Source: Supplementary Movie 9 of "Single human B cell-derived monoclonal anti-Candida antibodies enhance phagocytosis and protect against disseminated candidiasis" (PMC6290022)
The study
The authors clone antibody genes from single B cells of people who had recovered from Candida infection, make recombinant human IgG1 antibodies, and test which fungi they bind and whether they affect how macrophages deal with live fungal cells.

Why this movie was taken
It is the control for a matching movie with an anti-Candida antibody. Live wild-type Candida auris cells (green, FITC-stained) were pre-incubated with a control IgG1 antibody, then added to J774.1 mouse macrophages (magenta, LysoTracker Red, a dye for acidic compartments). In the paper's assays, loss of FITC signal is taken to indicate complete engulfment. A single field is shown, with the colours over a grey transmitted-light image. Spinning disk confocal microscopy at 37 °C, about one image per minute, covering the first 60 min; clock at top right, hard to read. Scale bar 17 µm.

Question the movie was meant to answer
How do macrophages and C. auris cells interact over the first hour when the fungus has been pre-incubated only with a control antibody?

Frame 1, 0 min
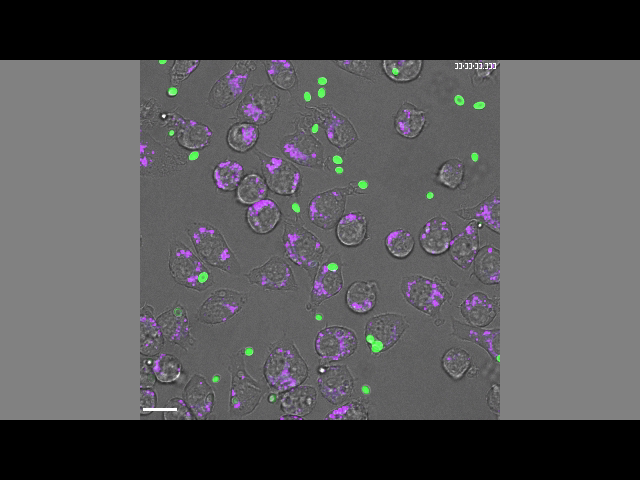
This is a meeting between phagocytes and yeast. J774.1 macrophages find particles with ruffles and protrusions, bind them through surface receptors, wrap them in actin-driven membrane and seal them into a phagosome, which then acidifies by fusing with endosomes and lysosomes. *Candida auris* grows mainly as ovoid yeast, with mannan outside and β-glucan beneath. A bound antibody would add an Fc handle for the macrophage's Fcγ receptors. The control IgG1 presumably leaves the wall uncoated, so uptake should depend on direct recognition, for example by Dectin-1, the main non-opsonic uptake receptor for *C. albicans* (PMC2583056), and on chance contact. The movie therefore probes this baseline rate of capture and engulfment.

At the start most yeast are bright and free between macrophages, while several already touch or overlie one, including a cluster of at least three on a single cell. A few yeast within macrophage outlines are dim, ring-like and weakly FITC-positive, so some uptake probably preceded the first image; FITC also fades at acid pH, which would fit a maturing phagosome. LysoTracker marks many small acidic compartments, clustered beside the nucleus or scattered peripherally, with no obvious ring around the bright yeast. Macrophages range from round to spread with ruffled edges, so their readiness to reach yeast probably differs.

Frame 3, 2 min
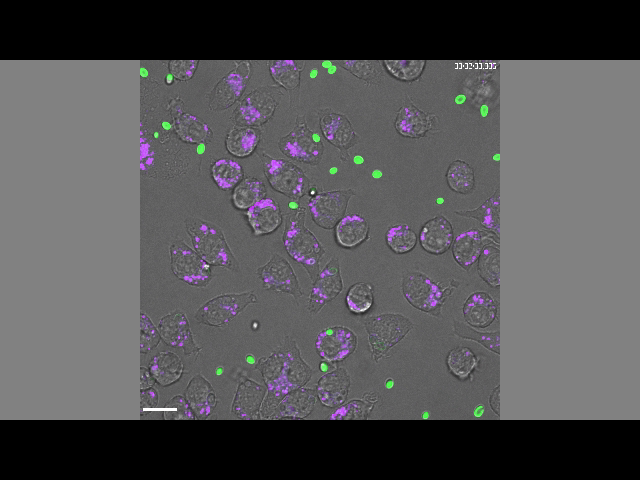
Macrophages finish taking up yeast they had already caught, showing that direct recognition alone can drive fast engulfment. The cluster on one spread macrophage loses FITC in steps: solid bright bodies, then bright rings, then faint outlines. A yeast on a neighbouring macrophage does the same. Free yeast stay bright, which argues against general bleaching; the likely cause is phagosome sealing and early acidification, since FITC dims as pH falls, although focus shifts may contribute to the ring stage.

Another macrophage shows a later step: a dim yeast-sized ring near its edge gains a LysoTracker rim, consistent with an acidifying phagosome probably fusing with late endosomes or lysosomes. The newly dimmed yeast lack a clear rim, so FITC loss may precede strong LysoTracker accumulation.

A free yeast meets a rounded macrophage and now lies within its outline, still bright: captured, but not yet demonstrably enclosed. Other free yeast shift position, probably by passive drift.

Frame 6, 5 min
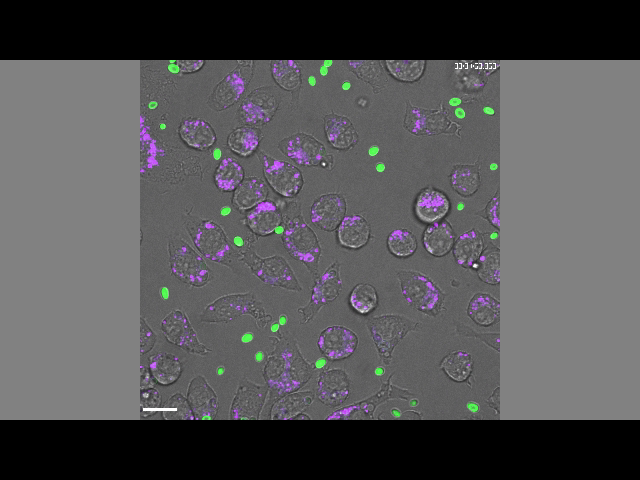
One macrophage appears to take up another yeast, while the rest mostly search. A bright yeast at the margin of the macrophage adjoining the LysoTracker-rich upper central one becomes a thin FITC ring within a minute and is almost invisible by 5 min, the same sequence as in the earlier cluster and consistent with rapid sealing. That macrophage also pushes a ruffled process toward a second, refractile body. Other macrophages extend ruffled processes, one near a pair of free yeast, probably actin-driven probing.

A new macrophage joins the right-hand cells at 4 min, where a minute earlier there was only medium and one yeast. It is a bright, refractile sphere with its acidic compartments clustered, so it probably settled out of suspension and is only beginning to attach.

The LysoTracker-rimmed phagosome keeps its rim, so its acidic state is stable. A neighbouring macrophage's faint FITC ring lies against LysoTracker compartments without a clear rim of its own, perhaps before fusion.

Most yeast remain bright and loose. I called the yeast over the rounded macrophage captured, but it vanished without a ring stage, so it may simply have drifted off. Yeast near macrophages can leave the focal plane as refractile, FITC-poor bodies, so dimming alone does not prove engulfment.

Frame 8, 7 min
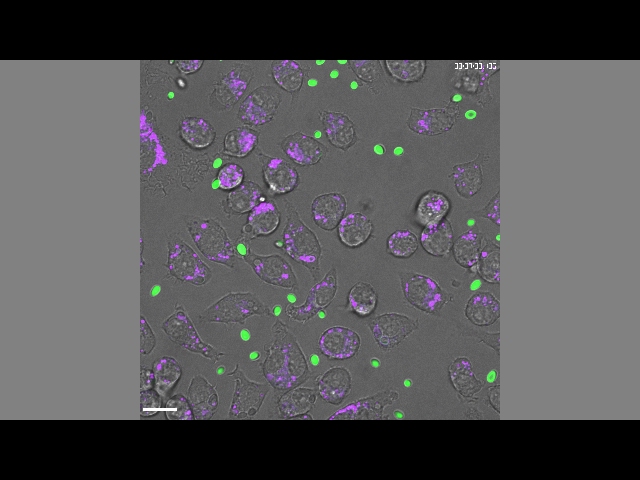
Capture stays slow and reversible: yeast mostly touch macrophages without any new, clear engulfment. A rounded, LysoTracker-rich macrophage now has two bright yeast against its margin, one of which just arrived, yet neither has dimmed. Contact alone has evidently not triggered immediate uptake, perhaps because few receptors have engaged the wall.

One yeast beside a process becomes refractile and FITC-poor, then fully bright again a minute later. Such recovery points to movement through focus and shows why FITC loss needs supporting evidence. The macrophage adjoining the upper central one has withdrawn the process it had pushed toward a second body; a bright yeast now lies just outside, possibly that body back in focus.

The acidic phagosome keeps a strong LysoTracker rim pressed against neighbouring acidic compartments, consistent with continuing maturation. A spindle-shaped macrophage broadens a ruffled process with acidic compartments extending into it, near free yeast. Clear vacuoles in other macrophages lack FITC and a LysoTracker rim, so they could be macropinosomes or young phagosomes.

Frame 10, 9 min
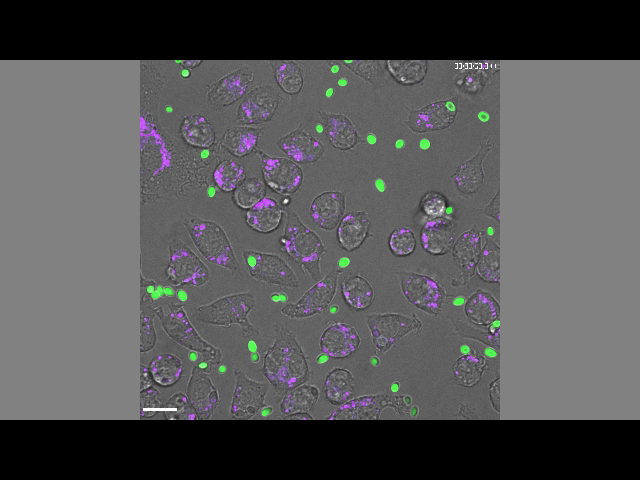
One macrophage makes the clearest new capture. The yeast that lay just beyond the tip of the central-left spread macrophage overlaps that tip at 8 min and lies fully within the cell outline by 9 min. The tip has broadened around it, probably through actin-driven membrane extension after receptor binding. The yeast keeps its full FITC signal and has no LysoTracker rim, so it may be in an open cup, newly enclosed or simply on top.

Other contacts fail. Both yeast against the LysoTracker-rich rounded macrophage have come away without dimming, suggesting weak or brief attachment. Near an upper-right macrophage, a yeast dims, then reappears as a bright ring over the cell edge, so that dimming was probably focus rather than uptake.

The acidic phagosome's distinct rim gives way to clustered LysoTracker patches by 9 min; fusion and remodelling, or a tilt out of focus, could explain this. At the left, incoming yeast gather into a clump within a minute, too fast for budding, so drift and perhaps mutual adhesion brought them together.

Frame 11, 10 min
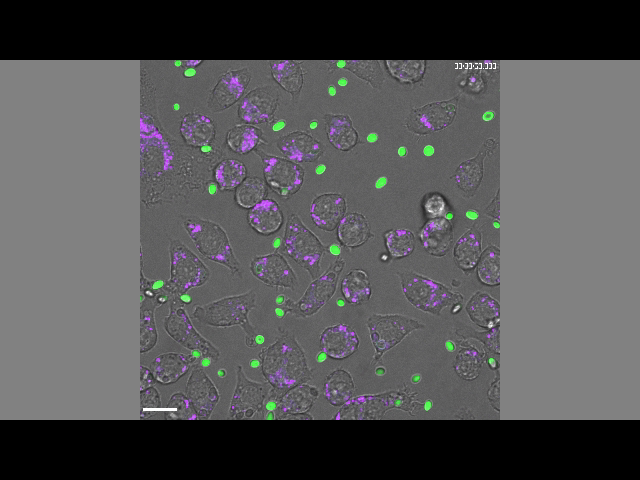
The capture at the tip of the central-left macrophage now looks like genuine engulfment. The yeast was fully bright at 9 min; it is now a thin, faint FITC ring in the same end of the cell, and the macrophage has shortened and rounded around it. Dimming inside the outline, in place, fits phagosome sealing within about a minute of overlap, much faster than the search that came before. LysoTracker compartments that were sparse there now cluster beside the ring without enclosing it, so lysosomes may be gathering before fusion.

The upper-right macrophage may have done the same: its bright yeast leaves only a faint trace at the cell edge, so my focus-only reading was too firm, although drift remains possible. A weakly FITC-positive body at the lower margin of the upper central macrophage is probably the refractile one that lay just outside, now in contact.

The left-hand clump has broken up, some of its yeast now refractile, so any mutual adhesion was weak.

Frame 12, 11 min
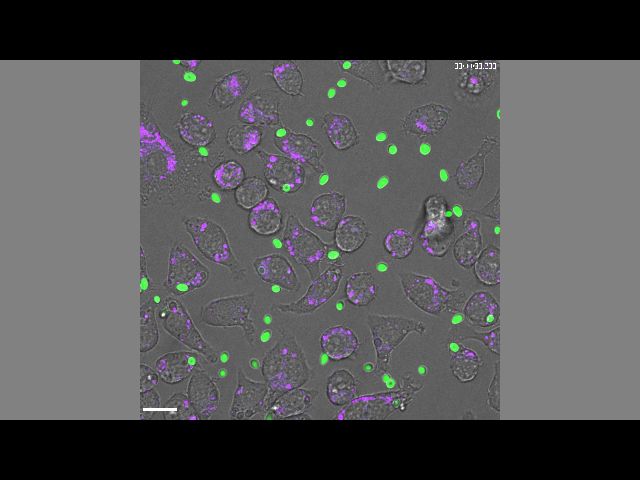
Macrophages mostly add contacts this minute because more yeast are reaching them, and the earlier engulfment holds. About 40 bright yeast are now in focus, against about 24 at 3 min; drift into the field and settling into the focal plane outpace uptake. The central-left macrophage keeps its faint FITC ring and stays rounded, as expected if the yeast is sealed inside; no continuous LysoTracker rim surrounds it, so strong lysosomal fusion has probably not followed yet.

The upper central macrophage tells the opposite story: the weak body at its lower margin regains FITC as a bright ring just inside the outline. Its earlier dimness was therefore probably focus rather than acidification, and it may now be bound or entering.

Fully bright yeast newly overlap the lower end of a left-hand spread macrophage and the upper-left edge of the upper central macrophage's neighbour, but neither is demonstrably enclosed. Another yeast remains beside a central macrophage's ruffled process, perhaps tethered, while the pair near the spindle-shaped macrophage separates as its process extends toward their former position. Without dimming in place, these remain encounters, and most yeast are still free.

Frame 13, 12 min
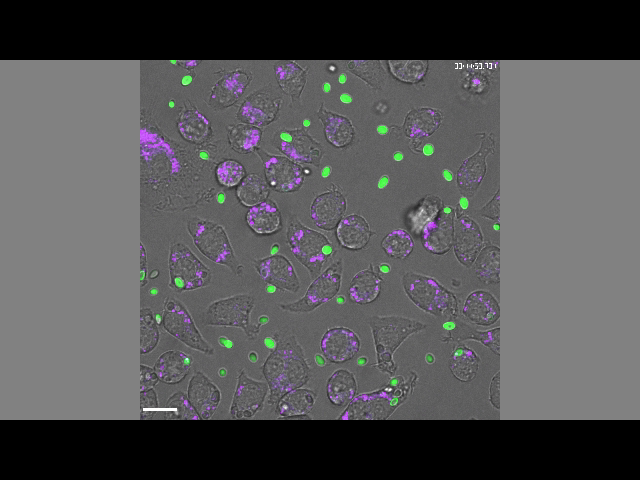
Several macrophages advance from contact to uptake. In the upper central macrophage, the FITC ring at the lower margin shrinks to a trace among LysoTracker compartments, and in a right-hand macrophage a bright yeast fades to a faint outline almost in place. Both fit sealing and early acidification, though a refractile body newly beside the first cell leaves escape possible there. The macrophage below the second has drawn its edge yeast inward, and that yeast is now partly ring-like.

The central macrophage's yeast was probably tethered: its ruffled process has retracted and the yeast now overlies the cell margin, still fully FITC-bright, so captured rather than demonstrably enclosed. A nearby rounded macrophage sends thin protrusions toward a free yeast, probably actin-based probing.

The central-left macrophage's earlier phagosome now has a weak LysoTracker outline, about two minutes after its FITC fell. If this holds, lysosomal fusion is beginning after the initial dimming. Most yeast remain free.

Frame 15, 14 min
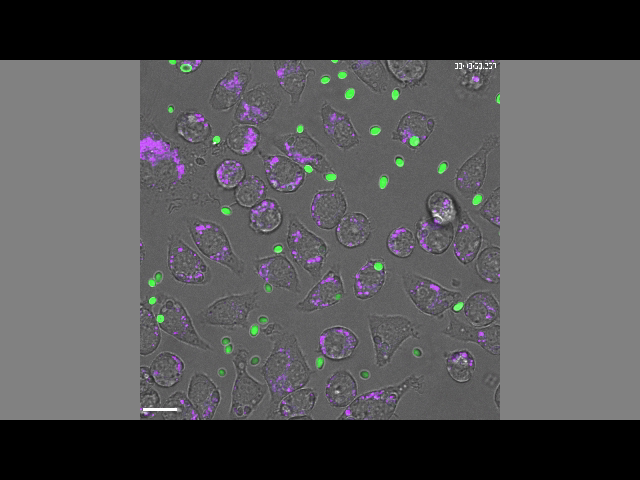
Uptake becomes more widespread, with several macrophages completing the sequence from binding to FITC loss. In the central macrophage, the tethered yeast goes from fully bright to a ring at 13 min and a faint trace by 14 min, in place, which fits sealing and early acidification. The upper central macrophage's neighbour and the left-hand spread macrophage likewise lose the bright yeast I left unresolved at 11 min, and the neighbour retains a yeast-sized outline, supporting enclosure. None shows a clear LysoTracker rim, consistent with lysosomal fusion lagging behind FITC loss.

Probing also pays off. The rounded macrophage that sent out thin protrusions now elongates around its target, while an upper-right macrophage, which had a ruffle beside a yeast, now overlaps it; both yeast remain bright, so enclosure is unproven. The spindle-shaped macrophage has acquired a dim yeast that was free at 12 min, probably newly engulfed. Without an expected Fc handle, uptake seems limited mainly by encounter and stable binding.

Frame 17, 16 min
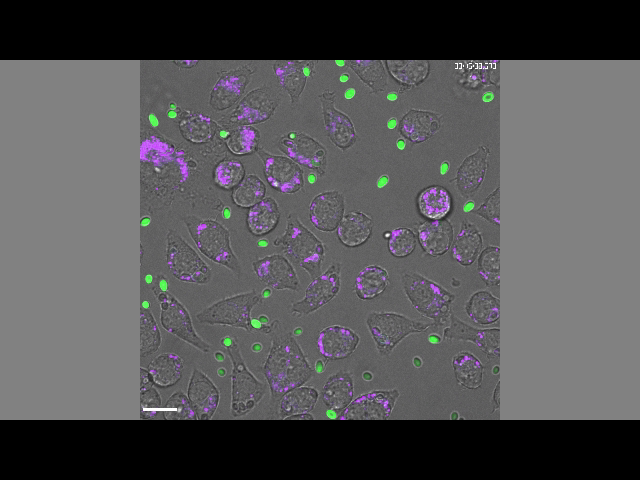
Macrophages now convert the latest captures into engulfment, and phagosomes mature in cells that fed earlier. The upper-right macrophage takes its yeast from solid FITC to a ring at 15 min, then to a yeast-sized outline at 16 min, so the overlap I left unproven was probably uptake. The macrophage beside the upper central cell also turns a bright edge yeast into a faint ring inside its outline. The macrophage that elongated around its target loses the yeast's FITC within a minute and rounds up again; rapid enclosure is likely, but without a ring stage escape remains possible.

In the central macrophage, LysoTracker now appears within the dark outline of the yeast that dimmed by 14 min, beside that cell's older rimmed phagosome. An oval phagosome in the upper central macrophage's neighbour is partly rimmed too. Both support acidification following FITC loss by roughly two minutes.

The macrophage that settled at 4 min, which has since lain contorted and partly out of focus on a right-hand cell, comes into focus as a sphere. It is probably still loosely attached rather than rounding for division. Free yeast remain plentiful.

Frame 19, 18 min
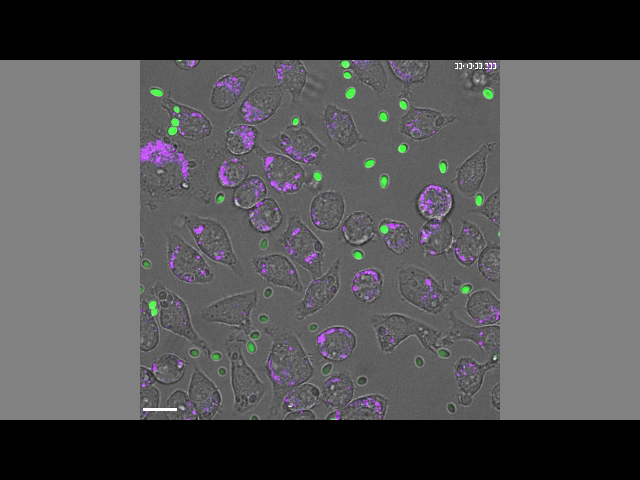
Macrophages take up at least one more yeast and catch others, so uptake still proceeds one yeast at a time. A LysoTracker-rich rounded macrophage near the upper left, not the one whose two yeast came away earlier, receives a bright yeast at its margin at 16 min and holds it over its edge at 17 min; by 18 min only a faint FITC trace remains just inside its outline, consistent with sealing within about a minute. The upper central macrophage has no FITC left at its lower margin, where LysoTracker compartments now crowd together.

The upper-left macrophage extends a process alongside three bright yeast, and a small rounded macrophage to the right acquires one, then elongates with it over its edge. These yeast are captured, not yet demonstrably enclosed.

Several yeast between macrophages in the lower half also dim while plainly outside any cell, whereas free yeast in the upper half keep full FITC. Bleaching cannot explain that split, so regional focus probably does, and FITC loss alone would overestimate uptake here. The spherical right-hand macrophage stays round with scattered acidic compartments and shows no division.

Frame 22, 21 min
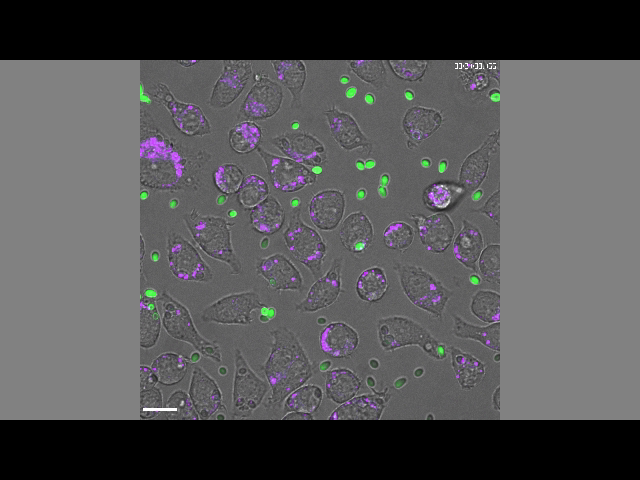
Macrophages are now both drawing in new yeast and processing recent captures. A central-right macrophage touches a yeast with its lower tip at 19 min, cups it with a small process by 20 min, then draws it inside its outline by 21 min. The yeast is still FITC-bright, so sealing is unproven; actin-driven extension and retraction probably did the work. The small macrophage that had elongated with its yeast rounds up as FITC falls to a trace at 20 min and then vanishes, supporting engulfment.

The left-edge macrophage holds two faint rings where bright yeast lay, probably recent phagosomes. The upper-right macrophage's older faint ring now has adjacent LysoTracker signal and a partial rim, suggesting continuing fusion.

Yeast at a lower-left macrophage's tip go from rings to bright bodies, so a ring alone does not establish acidification.

The spherical macrophage becomes smaller and strongly refractile with a tapering extension while keeping its acidic compartments. As a cell that arrived from suspension and never spread, it is probably contracting or partly lifting off rather than dividing.

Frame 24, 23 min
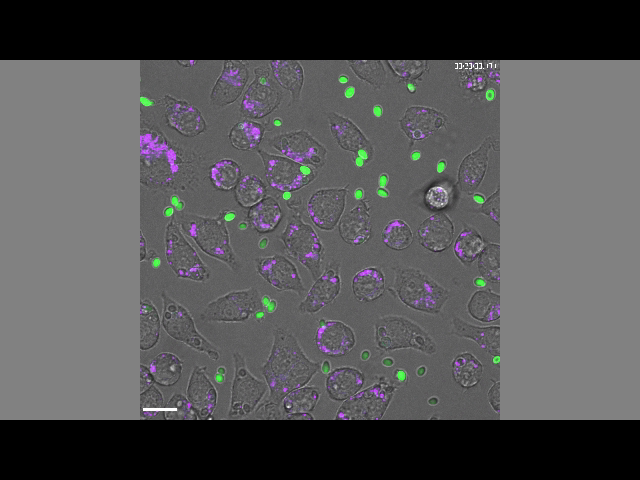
Macrophages finish several pending uptakes, while others bind yeast without ingesting them. In the central-right macrophage, the yeast it drew inward by 21 min falls from full FITC to a thin, faint ring within a minute and keeps that ring at 23 min, with LysoTracker compartments now pressed against it. The bright stage was therefore probably the last step before sealing, and acidic compartments arrive soon after. A lower-right macrophage behaves similarly: the bright yeast at its tip becomes faint within the tip, where FITC-poor, yeast-sized outlines remain.

The LysoTracker-rich upper central macrophage now has a bright yeast well inside its right margin after contact at its tip, captured but not demonstrably enclosed. By contrast, a spread macrophage in the lower left curves a process around clustered yeast at 22 min, then withdraws, leaving three outside, an apparently failed capture.

The spherical macrophage loses its extension and much of its visible LysoTracker signal. Because it is small and strongly refractile, lifting out of the focal plane is the likelier cause; a loss of lysosomal acidity cannot be excluded from this alone.

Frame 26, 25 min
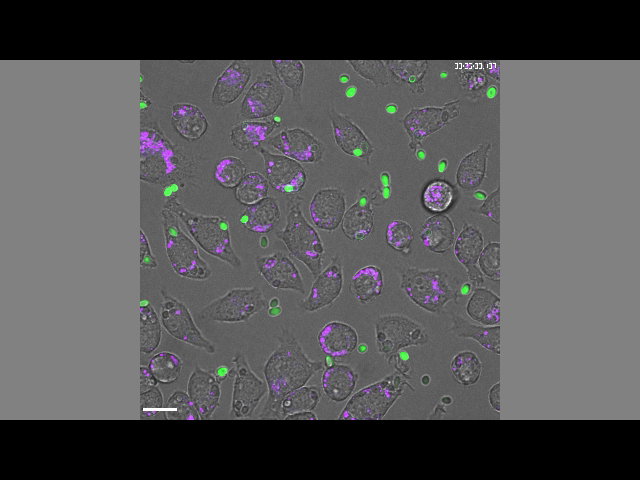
Several macrophages capture yeast at once, and two complete an uptake. In the LysoTracker-rich upper central macrophage, the yeast at the right margin stays fully FITC-bright at 24 min, then becomes a faint ring in place, supporting sealing. LysoTracker compartments crowd against it, so lysosomes may already be positioned to fuse. A second yeast now overlaps the same cell's lower margin. An upper macrophage whose ruffle caught two adjoining yeast at 22–23 min takes them in turn: the first is a ring at 24 min and a faint one by 25 min, while the second stays bright.

To the lower left of the upper central cell, a rounded macrophage contacts a yeast with a small process at 24 min and holds it at its margin by 25 min. Two neighbouring spread macrophages bring yeast from their tips to within their outlines. All three yeast keep FITC, so enclosure is unproven.

The lower-left capture I called failed probably succeeded in part: one clustered yeast dims over the cell, leaving a FITC-poor outline. The spherical macrophage regains strong LysoTracker signal, so its earlier loss was focus and the cell is alive.

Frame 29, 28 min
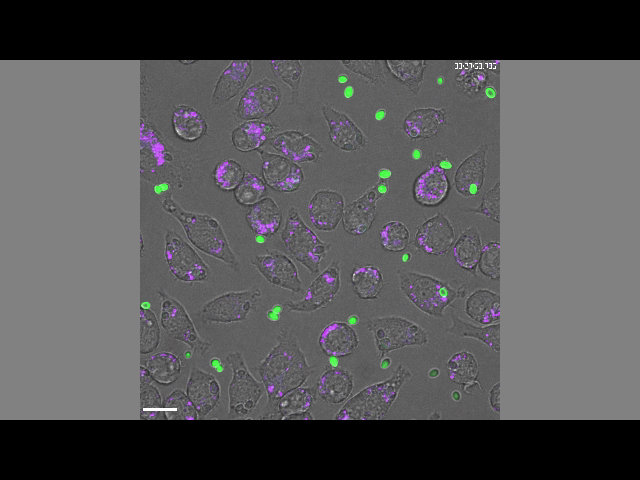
Macrophages convert nearly all the latest captures into engulfment, the strongest burst so far. The two neighbouring left-hand spread macrophages, the rounded one that held a yeast at its margin, and the LysoTracker-rich upper central macrophage all reduce bright yeast to faint rings or traces by 26 min, and the upper macrophage dims the second of its pair in the same minute. The upper central cell now holds two adjacent rings against its acidic compartments, so one meal does not prevent another. The central-right macrophage dims another yeast more gradually, leaving a FITC-poor outline near its tip by 27 min. At its opposite end LysoTracker forms a crescent over the older faint ring at 27 min, about five minutes after that yeast dimmed, probably lysosomal fusion.

A right-hand spread macrophage contacts a yeast at 26 min, draws it over its margin by 27 min, and holds a bright ring inside its outline by 28 min. LysoTracker compartments lie beside it without a clear rim, so it is probably entering rather than mature.

The spherical macrophage enlarges, loses refractility and elongates to touch a yeast with its acidic compartments intact, as expected of a late-settling cell becoming active.

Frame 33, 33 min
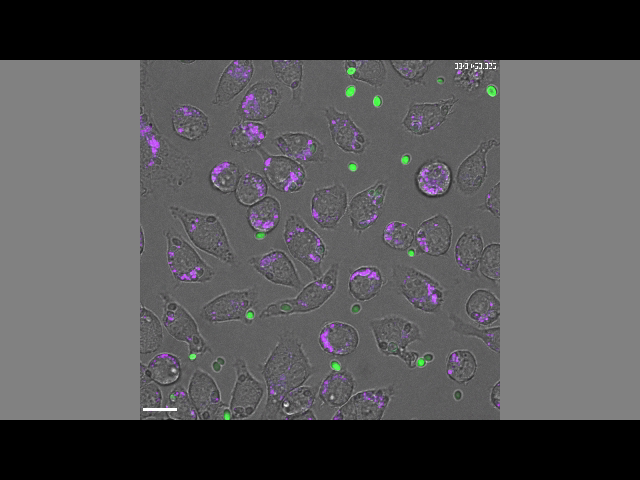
Macrophages keep feeding, and earlier meals do not prevent more. The central-right macrophage, already holding older phagosomes, reaches two yeast with its process, draws both along it by 31 min and keeps them FITC-bright at 32 min. By 33 min only faint traces remain in that tip, with LysoTracker compartments among them. Pulling in takes minutes and FITC loss about one, consistent with near-simultaneous sealing and early acidification. At the cell's opposite end, LysoTracker still wraps the older ring at 31–32 min.

The right-hand spread macrophage's bright ring loses FITC by 29 min, leaving a yeast-sized outline beside gathering LysoTracker compartments, which supports engulfment. The once-spherical macrophage has a bright yeast over its margin at 29 min, none by 31 min, and rounds again, so uptake is likely but loss is possible. Its right-hand neighbour takes an overlying yeast from bright at 28 min to a ring at 29 min and a trace by 31 min.

A spindle-shaped macrophage's process now overlies a dim yeast, but that yeast was probably already dim outside, so its low FITC does not prove enclosure. Many free yeast are similarly dim, probably out of focus.

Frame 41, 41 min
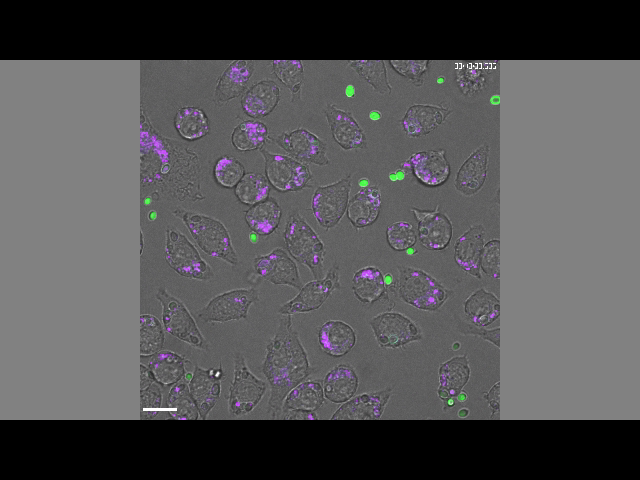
Macrophages process earlier meals and still complete a few new ones, while other approaches fail. In the LysoTracker-rich upper central macrophage, acidic compartments interleave with the clustered faint rings from 37 min. The central-right macrophage has LysoTracker partly outlining the rings near its feeding tip from 34 min, one to two minutes after that pair dimmed, and clearly by 41 min. Both fit continuing lysosomal fusion. A spread macrophage below and to its right differs: the faint ring near its lower margin, in the cell that took the first cluster, has no LysoTracker rim now. Acidic compartments are few in that cell, which may limit fusion.

That same spread macrophage stretches a process to two yeast by 35 min and retracts empty, and the macrophage beside the central-right one extends a ruffled process at 36 min and withdraws it by 40 min. Two others succeed: a rounded lower macrophage takes a margin yeast from bright at 39 min to a ring at 40 min and nothing at 41 min, and a large lower macrophage draws one in at 40 min, leaving a FITC-poor outline at 41 min.

The once-spherical macrophage pushes a process carrying acidic compartments toward two bright yeast; neither is enclosed yet.

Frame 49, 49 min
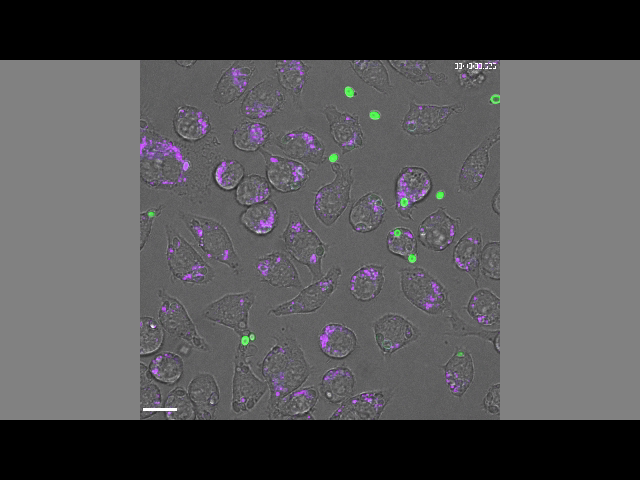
Macrophages resume capture while older phagosomes keep acidifying. The small rounded macrophage ingests the yeast that had lain almost still beside it since about 30 min: the cell meets it at 41 min, holds it bright inside its outline at 43 min, as a ring at 44 min and not at all by 45 min. The long wait was thus mostly proximity, and uptake took about three minutes once contact was firm. Two more bright yeast touch this cell by 49 min. Two macrophages to its left each lose an overlying bright yeast between 44 and 45 min, probably by rapid enclosure, though escape remains possible.

The once-spherical macrophage loses one bright yeast, rounds, then extends a process around another by 49 min. A central macrophage stretches a process to a drifting yeast, still outside it.

In the large left-edge macrophage, LysoTracker enters a dim yeast-sized body from about 41 min and fills it by 46–49 min, more than a rim. With *C. albicans*, such penetration was seen in dead rather than live cells (PMC4324242), so this yeast may be dying or permeable. The lower-right spread macrophage's faint ring still lacks a continuous rim, supporting cell-to-cell differences in maturation.

